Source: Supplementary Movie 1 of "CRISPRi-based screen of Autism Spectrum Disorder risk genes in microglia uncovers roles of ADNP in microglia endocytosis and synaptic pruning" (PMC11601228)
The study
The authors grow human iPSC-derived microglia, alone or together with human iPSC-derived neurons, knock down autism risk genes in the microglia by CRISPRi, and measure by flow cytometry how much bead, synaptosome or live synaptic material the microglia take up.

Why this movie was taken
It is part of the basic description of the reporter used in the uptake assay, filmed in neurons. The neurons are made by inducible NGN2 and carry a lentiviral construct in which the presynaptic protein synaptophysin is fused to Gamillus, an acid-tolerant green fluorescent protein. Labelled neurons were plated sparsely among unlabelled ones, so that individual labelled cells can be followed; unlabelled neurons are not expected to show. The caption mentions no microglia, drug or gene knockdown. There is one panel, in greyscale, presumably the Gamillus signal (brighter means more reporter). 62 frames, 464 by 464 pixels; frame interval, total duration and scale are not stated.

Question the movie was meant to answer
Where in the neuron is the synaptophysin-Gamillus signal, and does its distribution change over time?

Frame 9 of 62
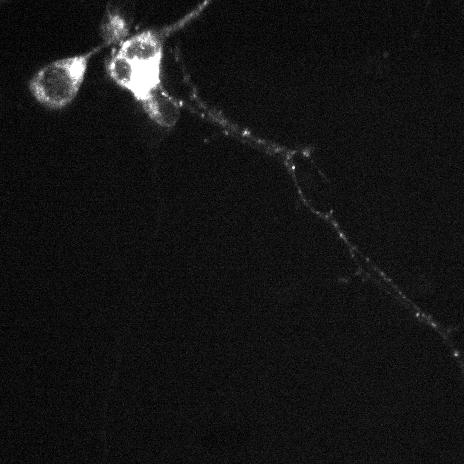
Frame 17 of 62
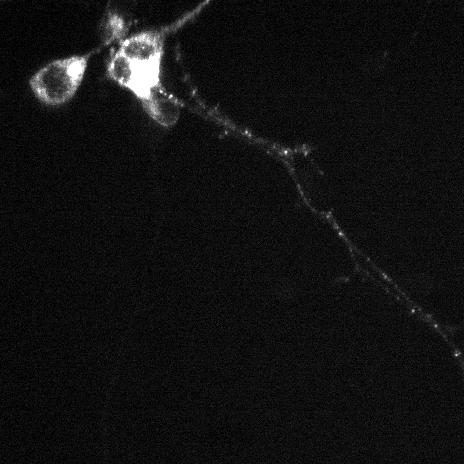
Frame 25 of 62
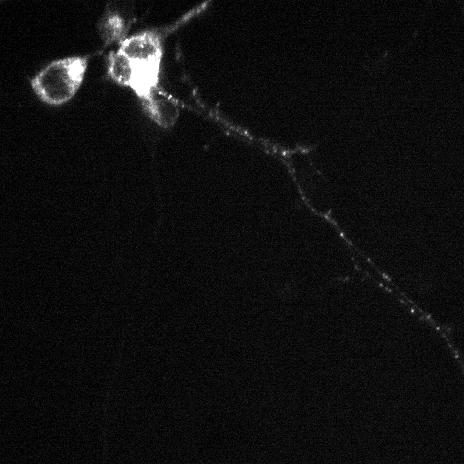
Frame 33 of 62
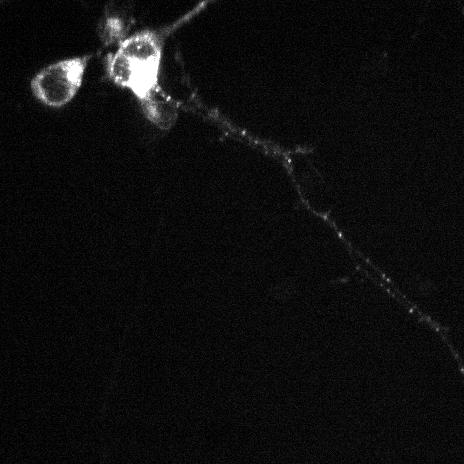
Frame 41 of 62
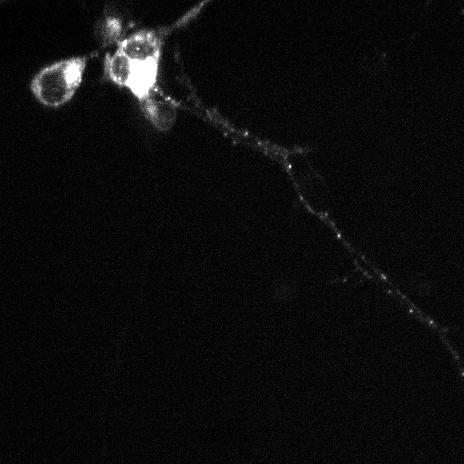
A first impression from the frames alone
One carrier runs inward, pauses long at the junction, reverses into a slow accelerating outward run, then parks by the spur. Seen: a bright punctum returns to the junction by about frame 14 and stays. It edges outward from about frame 26, steps at frame 38, moves in most frames from about 41 to 48, waits at the bend until about 52, and stops beside the spur from 56 to 62. It passes a stationary punctum, so the neurite is not simply sliding. Established: vesicle precursors move with kinesin and dynein and can pause or reverse. Inference: the gradual start looks more like a tug-of-war, a loosening tether or a large, draggy organelle than a small KIF1A precursor. Because Gamillus tolerates acid, it could also be an endolysosome or autophagosome carrying synaptophysin, although mature ones usually move inward.

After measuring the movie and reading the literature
A bright vesicle spot stops, starts and re-parks
One bright spot of a synaptic-vesicle protein lingers for most of the movie around a fork in a neuron's process, then travels outward in about eight frames and parks by a side spur, which is the stop-and-go transport already known for such carriers.

Tests that could settle cause or identity come first: a second marker, motor perturbation and calibrated time could not be run. Two tests came out against my first reading: the carrier is not wider than a reference punctum, and apparent faster dim cargo in the branch does not exceed chance.

Synaptophysin is carried along neurites on vesicles driven by kinesin and dynein (established). The question was whether one bright punctum really reverses at a fork and makes a slow accelerating run, and what that says about it.

In 1 of 1 carrier the core event is real. After registration to a stationary distal punctum, the kymograph shows one unbroken bright track through 62 frames. It is parked just below the fork in frames 1-8, moves inward about 15 px by frame 14, and sits there until 25. It is then displaced outward, runs from arc 49.5 to 108 px between frames 41 and 49, waits at the bend until 52, and parks at the spur base from 56. Both proposed refutations fail. At frame 21 a second, dimmer punctum is resolved beside the parked spot, which keeps its signal. The run also persists under local registration, at 37 px against 36 raw over frames 37-46, and the carrier passes a punctum that stays put.

The dynamic wording is weaker. The 'gradual start' is mostly plateaus and jumps, the largest 10 px between frames 37 and 38, although a small outward trend over 26-37 remains. Acceleration within the run is not distinguishable from constant speed with one stop, and a drift-then-run model beats smooth acceleration. So the inference from gradual start to tug-of-war, loosening tether or drag is not supported, and none of these is excluded.

Organelle identity cannot be told. The spot is near resolution-limited, so its width gives no sign of a large organelle, and its brightness is clipped in most frames. A small cluster of vesicles, a single carrier and a degradative organelle all remain possible. One partial repeat exists: on the trunk a bright spot becomes two at frame 31, and one part moves outward for about five frames and then parks. The other two movies cannot test it.

The paper reports only that puncta traffic along neurites and plots no transport. Synaptic vesicle carriers are already known to pause at shared sites (PMC3103415) and to pause at branch points and leave in any direction (PMC11234195). This is one more example of known behaviour, without scale, replicates or markers, and merits low interest.

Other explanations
These overlap as mechanisms; percentages are judgements.

1. Opposing kinesin and dynein (tug-of-war) on the carrier: about 30%. For: one reversal. Against: its specific cue, smooth gradual acceleration, fails model comparison. Motors untested.

2. Tether release, or normal transport with pauses shorter than one frame: about 30%. For: jumps at 25-27, 30-31, 37-38. Against: none measured; frame interval unknown, so untested.

3. Degradative organelle (endolysosome, amphisome) carrying synaptophysin: about 20%. For: acid-tolerant reporter; bright SV/LAMP1 puncta known. Against: no width excess; net outward motion. One colour cannot decide.

4. Cluster of small SV precursors below the resolution limit: about 35%. For: near resolution-limited spot, and a bright trunk spot that becomes two, 1 event. Against: no sustained splitting of this carrier seen.

5. Replacement by different puncta: under 5%.

6. Neurite sliding or drift for the run: under 3%. Drift and jitter do affect 1-2 px wobbles; local and distal references differ by sd 1.3 px.

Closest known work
NEAREST: PMC3103415 (opened, passages). Synaptic vesicle protein transport vesicles pause repeatedly at shared sites; mean pause about 100-110 s, mean speed about 0.2 um/s. Same: stop-and-go synaptic-vesicle cargo with long pauses at particular places. Differs: calibrated populations, not a human iNeuron fork. Left as new: only one more example, in human iNeurons with Gamillus.

- PMC11234195 (opened, passages): about 40% of anterograde pre-SVs pause at a worm axon branch point; paused ones remobilise into branch, distal process or toward soma. Same: pausing and remobilising at a fork. Differs: in vivo, GFP::RAB-3.
- PMC7478246 (opened, passages): bright SV/LAMP1 puncta mostly static, short slow moves. Differs: two colours, rat; size and relative speed not matched here.
- PMC7873188 (opened, passages): pauses and rare reversals (about 5%) at microtubule ends.
- PMC10959120 (opened, passages): SYP+ vesicles in iNeurons, fast outward and fewer inward.
- PMC10662051 (abstract only): opposing motors give runs, pauses, reversals without regulators.

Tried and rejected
- 'Dimmer puncta in the branch are faster': by eye a few candidates (frames 12-15, 21-23), but automatic three-frame chains are no more frequent than in shuffled frames (7 against mean 6.3, p = 0.43). Withdrawn.
- 'Large organelle' from spot width: carrier is not wider than the reference. Withdrawn.
- Greedy tracking lost the carrier after frame 37; replaced by kymograph path tracking.
- An automatic track of the trunk punctum jumped to the stationary neighbour; per-frame peak lists then resolved both spots.
- Block matching replaced by masked half-pixel registration.
- Brightness as size or acidity: rejected, clipping and dimming. Speeds in um/s: not possible.

